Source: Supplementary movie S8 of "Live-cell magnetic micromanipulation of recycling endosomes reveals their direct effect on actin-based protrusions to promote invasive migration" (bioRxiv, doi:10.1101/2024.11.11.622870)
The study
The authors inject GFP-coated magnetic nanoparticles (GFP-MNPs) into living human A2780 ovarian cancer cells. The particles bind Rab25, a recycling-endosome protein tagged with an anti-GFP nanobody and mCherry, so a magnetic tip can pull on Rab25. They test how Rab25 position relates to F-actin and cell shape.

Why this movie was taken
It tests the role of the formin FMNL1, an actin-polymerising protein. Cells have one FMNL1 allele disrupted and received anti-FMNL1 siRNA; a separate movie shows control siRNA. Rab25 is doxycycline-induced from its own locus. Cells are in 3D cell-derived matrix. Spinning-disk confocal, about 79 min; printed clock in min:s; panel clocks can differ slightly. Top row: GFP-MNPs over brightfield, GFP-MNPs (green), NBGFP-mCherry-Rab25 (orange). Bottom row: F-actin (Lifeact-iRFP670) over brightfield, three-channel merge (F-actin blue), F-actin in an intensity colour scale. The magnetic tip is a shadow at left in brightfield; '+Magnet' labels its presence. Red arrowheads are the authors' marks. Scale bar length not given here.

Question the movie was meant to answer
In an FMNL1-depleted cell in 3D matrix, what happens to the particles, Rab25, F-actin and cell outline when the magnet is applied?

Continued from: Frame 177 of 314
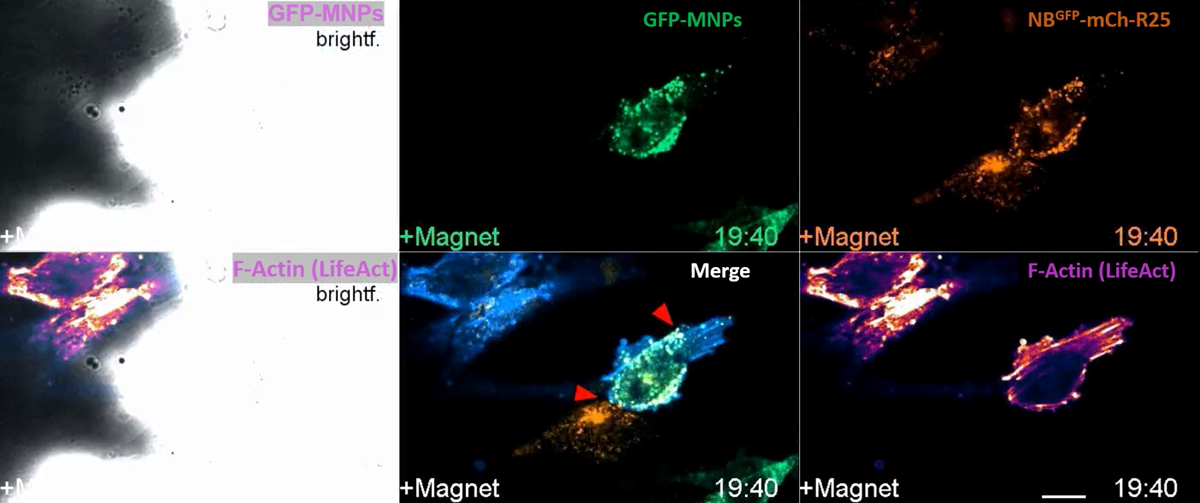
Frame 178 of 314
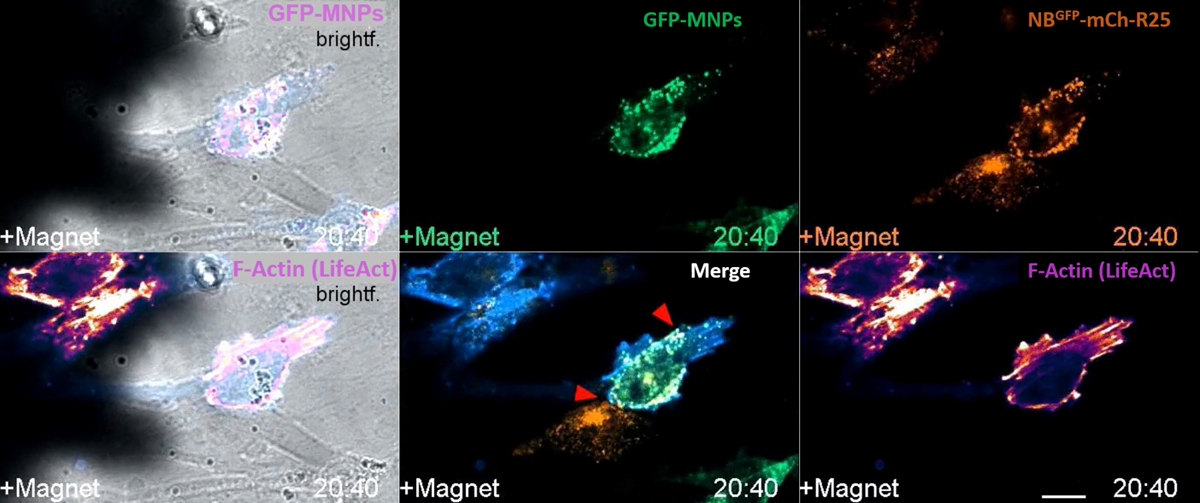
The injected cell has come through the brightfield washout with its architecture intact and still gives no clear directed response. With contrast restored, the process toward the tip is again continuous with the cell body, its outer part under the tip's shadow. It has neither retracted nor been torn, and Lifeact there remains faint, so this extension is probably held by matrix adhesion or other cytoskeletal elements rather than by dense actin.

GFP-MNPs and Rab25 still match along the far flank, in the centre and into the away-facing protrusion. A small group of dim particle puncta remains just inside the base of the process, still without detectable Rab25. Brightfield also shows dark granules crowded in the half of the body away from the tip; they could be vesicles or particle aggregates, and they are not gathered on the magnet side.

The knobbed upper flank and away-facing actin bundles persist, and a short Lifeact-rich strip at the cortex points toward the process where the body meets it. Rab25 remains unrelocated, so FMNL1's downstream role is still untested.

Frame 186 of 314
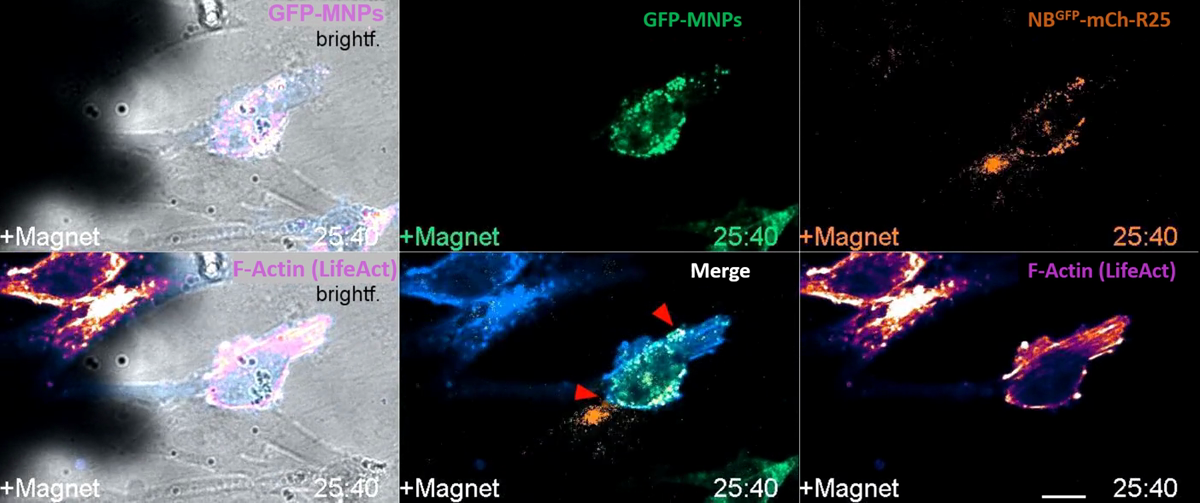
The injected cell lets a small group of particles settle at the base of the process facing the tip but sends no protrusion there. Over five minutes the dim GFP-MNP puncta just inside the process persist and strengthen slightly, clearly above their level before the tip came closer. They do not run on along the process, and no Rab25 is seen with them. The bulk of the particles stays along the far flank and at the base of the away-facing protrusion. The tip's shadow has begun to shrink, so the force may already be easing.

F-actin keeps turning over despite FMNL1 depletion. The knobs on the upper flank change shape and stay short; they could be small blebs gaining an actin cortex or ruffles folding back, and the frames cannot separate the two. Faint Lifeact in the first part of the process is slightly stronger than before the brightfield washout, though a focus change could add to that. Bundles still fill the away-facing protrusion, whose end does not advance.

The central Rab25 spot is visible through 24:40, then fades at 25:40 as dispersed Rab25 also drops out in the uninjected cells, so lost detection is likelier than endosome dispersal.

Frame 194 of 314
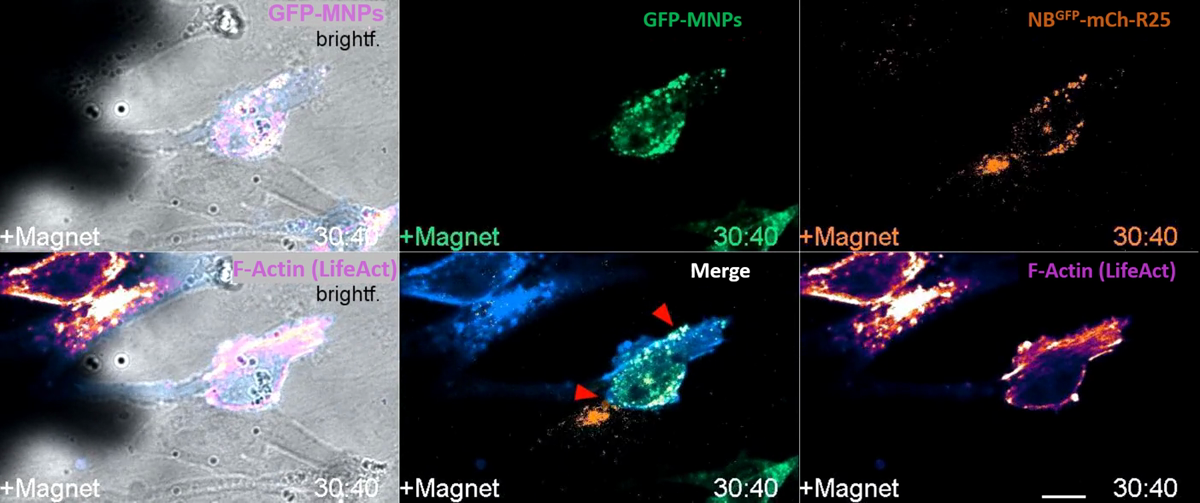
The injected cell still gives no large directed response, although the pull is probably no longer constant: the tip's shadow has shrunk by more than a third since 15:40 while still covering the outer part of the process. Dim GFP-MNP puncta continue to collect at the base of the process, but they are a very small fraction of the load. GFP-MNPs and Rab25 stay matched along the far flank and into the away-facing protrusion. The central Rab25 spot is faintly visible again from 26:10 where it was before, which supports lost detection rather than dispersal at 25:40. Endosomes that keep their places this long are probably anchored or caged, or the force on each is too small to move them.

Actin keeps turning over locally: the knob-like lobes on the upper flank rearrange without lengthening, the Lifeact-rich knob on the far flank persists, and the bundles remain polarised away from the magnet. A Lifeact-rich strip persists where body meets process. The cell nearest the tip, which has no visible GFP-MNPs, also reshuffles its actin-rich fringe, so such remodelling needs no magnetic pull on Rab25. Without clear Rab25 relocation, FMNL1's downstream role is still untested.

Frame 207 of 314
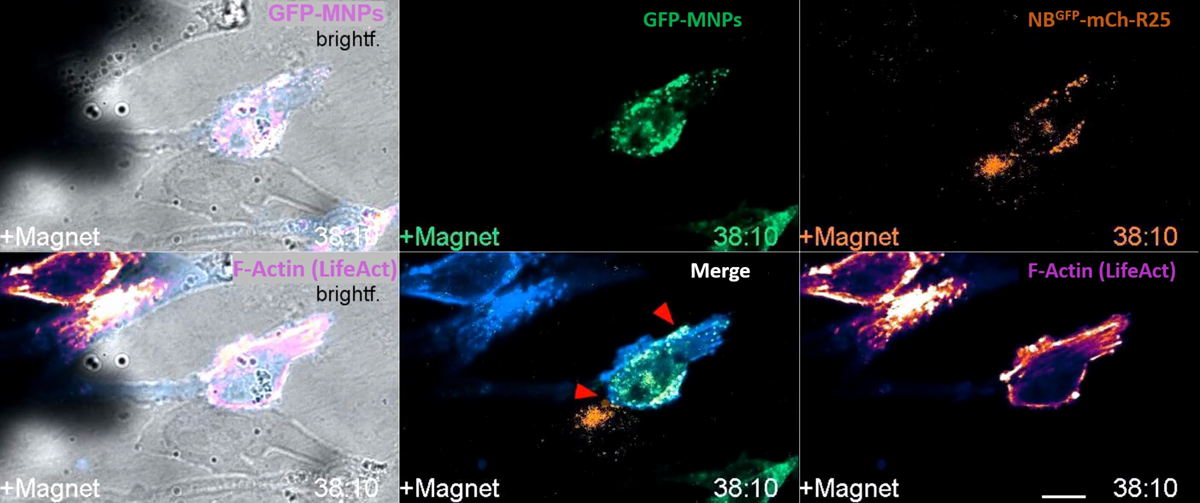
The injected cell maintains its polarity through another seven and a half minutes, and most of its double-positive endosomes still do not move toward the tip. Rab25 remains in rows along the far flank and upper edge, reaching into the away-facing protrusion, and its central spot fluctuates without moving, as expected from local trafficking or focus changes. The tip's shadow keeps shrinking, to about half its largest extent.

GFP-MNPs also occupy the tip-facing half of the body and, increasingly, the base of the process, where little or no Rab25 is detected. Only a subset of particles therefore reports on visible Rab25 endosomes. The rest may be unbound, or sit on endosomes with too little Rab25 to see. Particles freer of tethers would be expected to creep first, which would fit this group.

Lifeact strengthens in the strip where the body meets the process, beside the particle group, but no outgrowth follows. The knob on the far flank persists and the upper lobes reshape without extending. Local actin assembly next to a few particles is suggestive, but with no Rab25 seen there it cannot be tied to Rab25 or to FMNL1.

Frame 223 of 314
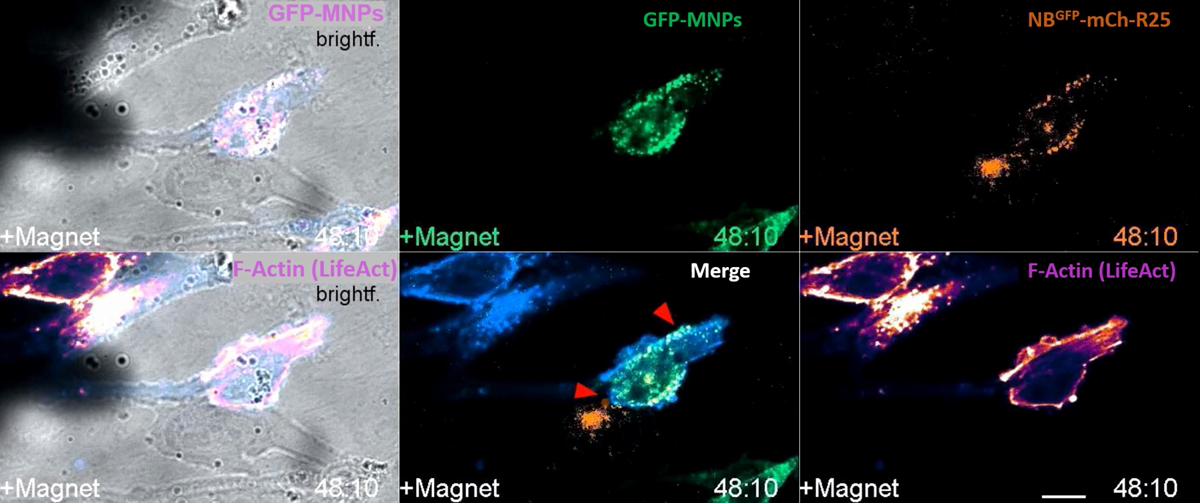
The injected cell again holds its polarity for ten minutes, while its endosomes redistribute mainly locally. A central GFP-MNP cluster becomes more distinct from about 41:40 and overlaps the Rab25 spot there. Particle-loaded endosomes are therefore probably gathering in a perinuclear recycling compartment by microtubule-based traffic, although a small focus shift could contribute. The GFP-MNP group at the base of the process also grows, and a very dim spot appears intermittently a little farther along. No Rab25 is detected with them, so this is slow movement of a few particles, not visible relocation of Rab25. The tip's shadow continues to shrink but still covers the outer process.

Lifeact in the strip where the body meets the process is at its strongest here and stays bright to 48:10, ending in a rounded tip that points along the process but does not advance. It lies beside the particle group, yet ordinary cortical assembly or tension at an adhesion would look the same. The upper lobes reshape, and the far-flank knob and away-facing bundles persist. Because so little Rab25 has moved, FMNL1's role downstream of Rab25 relocation stays unresolved.

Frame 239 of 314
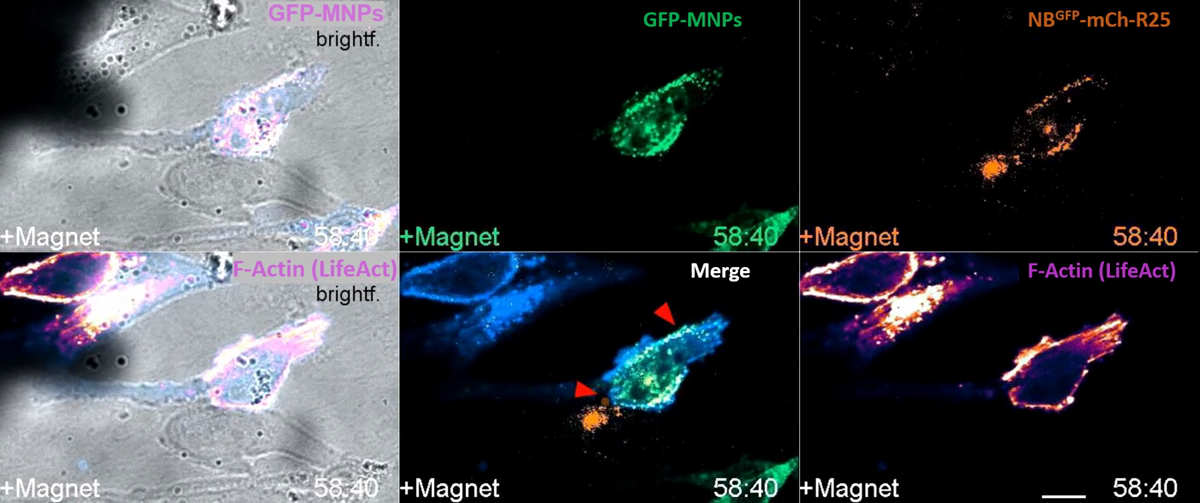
The injected cell keeps remodelling its cortex but still builds no protrusion toward the magnet, and the pull is weakening. The tip's shadow leaves the process between about 50 and 58 minutes. From about 53:40 Lifeact strengthens along the lobed upper flank and joins the strip where body meets process, which dims somewhat but persists. F-actin is thus probably being reassembled locally, although contraction or folding of the lobes could also concentrate it. A faint Lifeact patch just inside the process becomes brighter, still far weaker than the cortex. The bundles in the away-facing protrusion persist but have dimmed since the start, most clearly along its lower edge.

GFP-MNPs and Rab25 form a continuous row just inside the upper edge, running into the away-facing protrusion, which suggests endosome traffic or retention beneath the cortex rather than capture. The GFP-MNP group at the base of the process is now severalfold brighter than when the tip came closer at 15:40, while whole-cell GFP has risen by only about a tenth. A slow, directed creep of a few particles is therefore plausible. They still lack detectable Rab25, so these changes do not establish a Rab25-driven response or show what FMNL1 contributes.

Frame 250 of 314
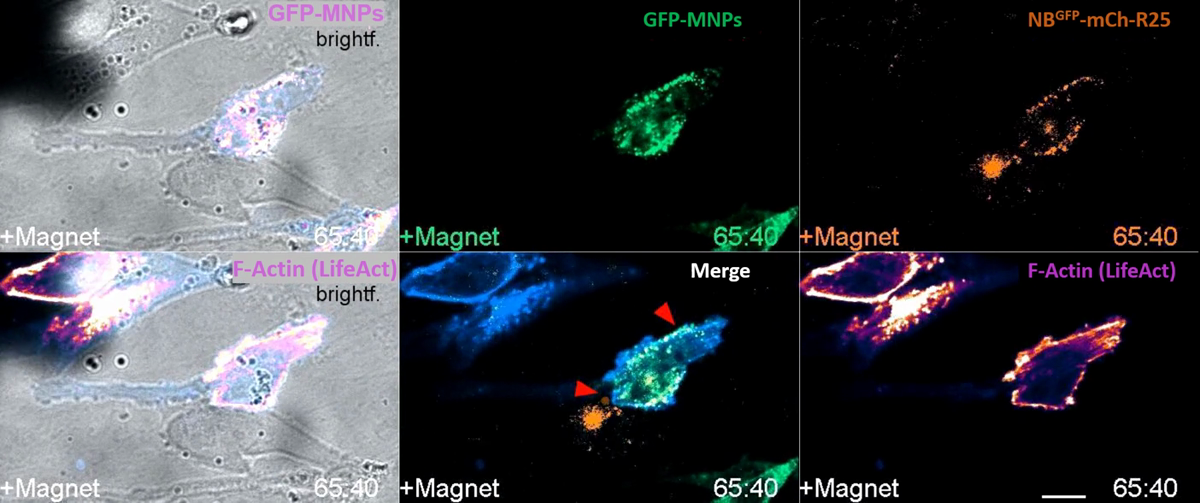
The injected cell keeps its polarity for seven more minutes as the tip draws farther away. The process now shows a blunt end clear of most of the shadow, continuing a retreat that began earlier, so immobility here says less about endosome tethering. Its length has changed little: the end lies only slightly beyond where it stood when the tip arrived. The GFP-MNP group at its base stays and grows no further, perhaps dimming slightly, as expected if the pull has eased, though a plateau could have other causes.

The GFP-MNP row beneath the upper edge and the far-flank puncta stay in place. Rab25 along that edge still appears as a dotted row and the central cluster loosens a little, consistent with local traffic or fading detection, and no Rab25 is detected in the process.

Actin turnover continues along the cortex. The bright strip where body meets process breaks into shorter pieces, the lobed upper flank stays Lifeact-rich without advancing, and the far-flank knob sits lower, near the corner of an increasingly angular body. Straight Lifeact along the lower edge probably reflects tension between adhesions. With so little Rab25 relocated, FMNL1's role cannot be isolated.

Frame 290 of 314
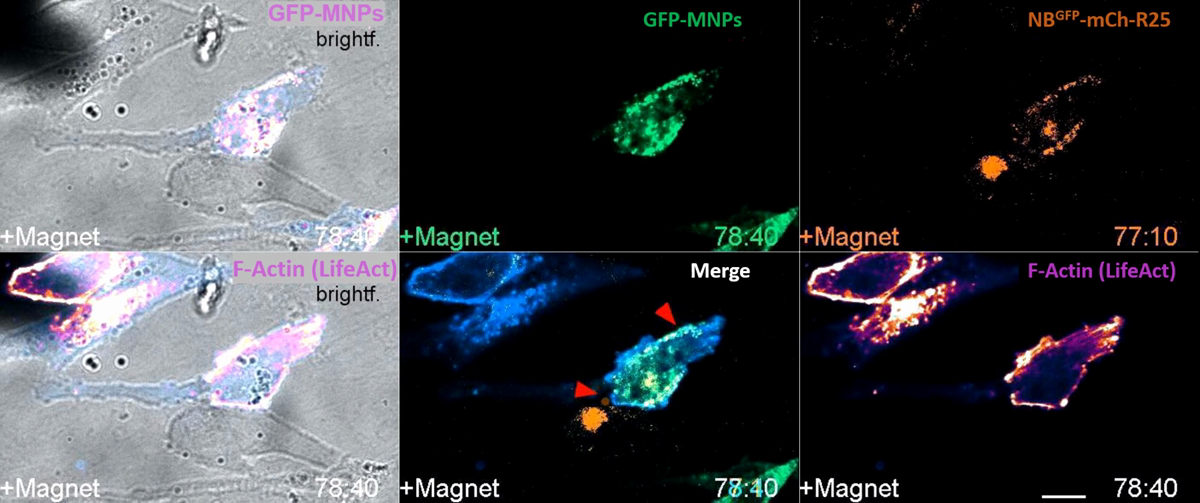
The injected cell ends the recording with its polarity unchanged and no protrusion toward the magnet, which continues to draw back. Most endosomes have gathered locally instead: late in the interval GFP-MNPs form coarser clusters in the body, one overlapping a stronger central Rab25 spot, probably through traffic into a perinuclear compartment or endosome fusion. The particle-free neighbour's Rab25 centre also looks denser, so this needs no pull. The small GFP-MNP group at the base of the process remains, still without detectable Rab25, beside a faint Lifeact patch that lies well below cortical brightness.

Lifeact marks the lobed upper flank, a strengthened straight lower edge and the far-flank knob at its corner, while the away-facing bundles persist but stay dimmer than at the start. Cortical actin thus keeps turning over without new outgrowth. The clock then stays at 78:40 (77:10 for Rab25), so the later stillness is a held image.

This cell fits a missing FMNL1-dependent response. But only a few particles reached the process and no Rab25 was seen with them, so it cannot separate lost actin assembly downstream from failure to move the endosomes. FMNL1 might itself help Rab25 redistribute.

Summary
Anti-GFP nanobody on Rab25 captures GFP-MNPs, so a magnet can pull Rab25-positive recycling endosomes. If those endosomes direct protrusion through the formin FMNL1, relocating them in depleted cells should produce little new F-actin. Before the pull (to about 02:50), the injected cell was already polarised away from the future tip position. It had Lifeact-rich bundles in a short protrusion and a long, actin-poor process on the opposite side, whose far end already appeared to creep outward slightly.

The tip arrived at about 03:20–04:30 and moved closest at about 15:40. Its shadow then shrank steadily, leaving the process by about 58 min. The bulk of GFP-MNPs and Rab25 stayed in the body, along the far flank and into the away-facing protrusion. A small group of dim GFP-MNP puncta collected just inside the process from about 17–20 min, grew until about 58 min and then levelled off. No Rab25 was detected with it. Late on, coarser particle clusters appeared, one over the central Rab25 spot.

Cortical actin kept turning over. Spikes on the upper flank became knob-like lobes, and Lifeact strengthened where the body meets the process, most at about 38–48 min, without outgrowth. A bright knob on the far flank persisted. The away-facing bundles persisted but dimmed, while the body became more angular. The clock stops at 78:40.

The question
The movie answers this partly. It clearly shows that this cell built no new F-actin protrusion toward the magnet and kept its away-facing polarity (04:10, frame 143; 19:10, frame 176; 30:40, frame 194; 78:40, frame 290). A few particles did move into the base of the tip-facing process (frame 178 onward; 58:40, frame 239), but the overall particle distribution did not shift measurably toward the tip. Local Lifeact next to that group rose modestly, so a weak local response cannot be excluded.

Because Rab25 was not clearly relocated, the movie does not show whether FMNL1 acts downstream of Rab25 position, helps Rab25 move, or neither. One cell, varying tip distance and fading Rab25 signal also limit it. In the companion movie of an FMNL1+/+ cell, a spiky, actin-rich lobe extends on the tip side by about 18 min and persists. That contrast fits a need for FMNL1, but that cell began with a broad, active front and most of its particles also stayed at the rear, so the two are not closely matched.

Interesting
Particles at the base of the process gather mainly after the tip comes closest and stop increasing as it withdraws, while whole-cell GFP rises only slightly. I am confident that they gather; that the magnet drew them is a moderate guess, since traffic, thickening of the process base or focus could contribute. Reversing the tip, and following a cell with untagged particles, would test this.

The particle-free neighbour's Rab25 changes from an elongated distribution to one dense, round centre (04:10 to 78:40). Fading hides dim endosomes and explains part of this, but not easily the compact, bright centre, so perinuclear gathering is likely; cell rounding or stress could drive it. Confidence is moderate. Membrane and centrosome markers, with a lower light dose or dynein inhibition, would separate these causes.

The injected cell's upper flank changes from spikes to knobs and lobes (about 12 to 18 min). This could mean a shift from filopodia-like projections to blebs or ruffles, possibly favoured by FMNL1 loss. I am confident of the shape change, but the FMNL1 link is a guess. Membrane imaging at higher speed, with FMNL1 rescue and myosin or Arp2/3 inhibition, could decide.

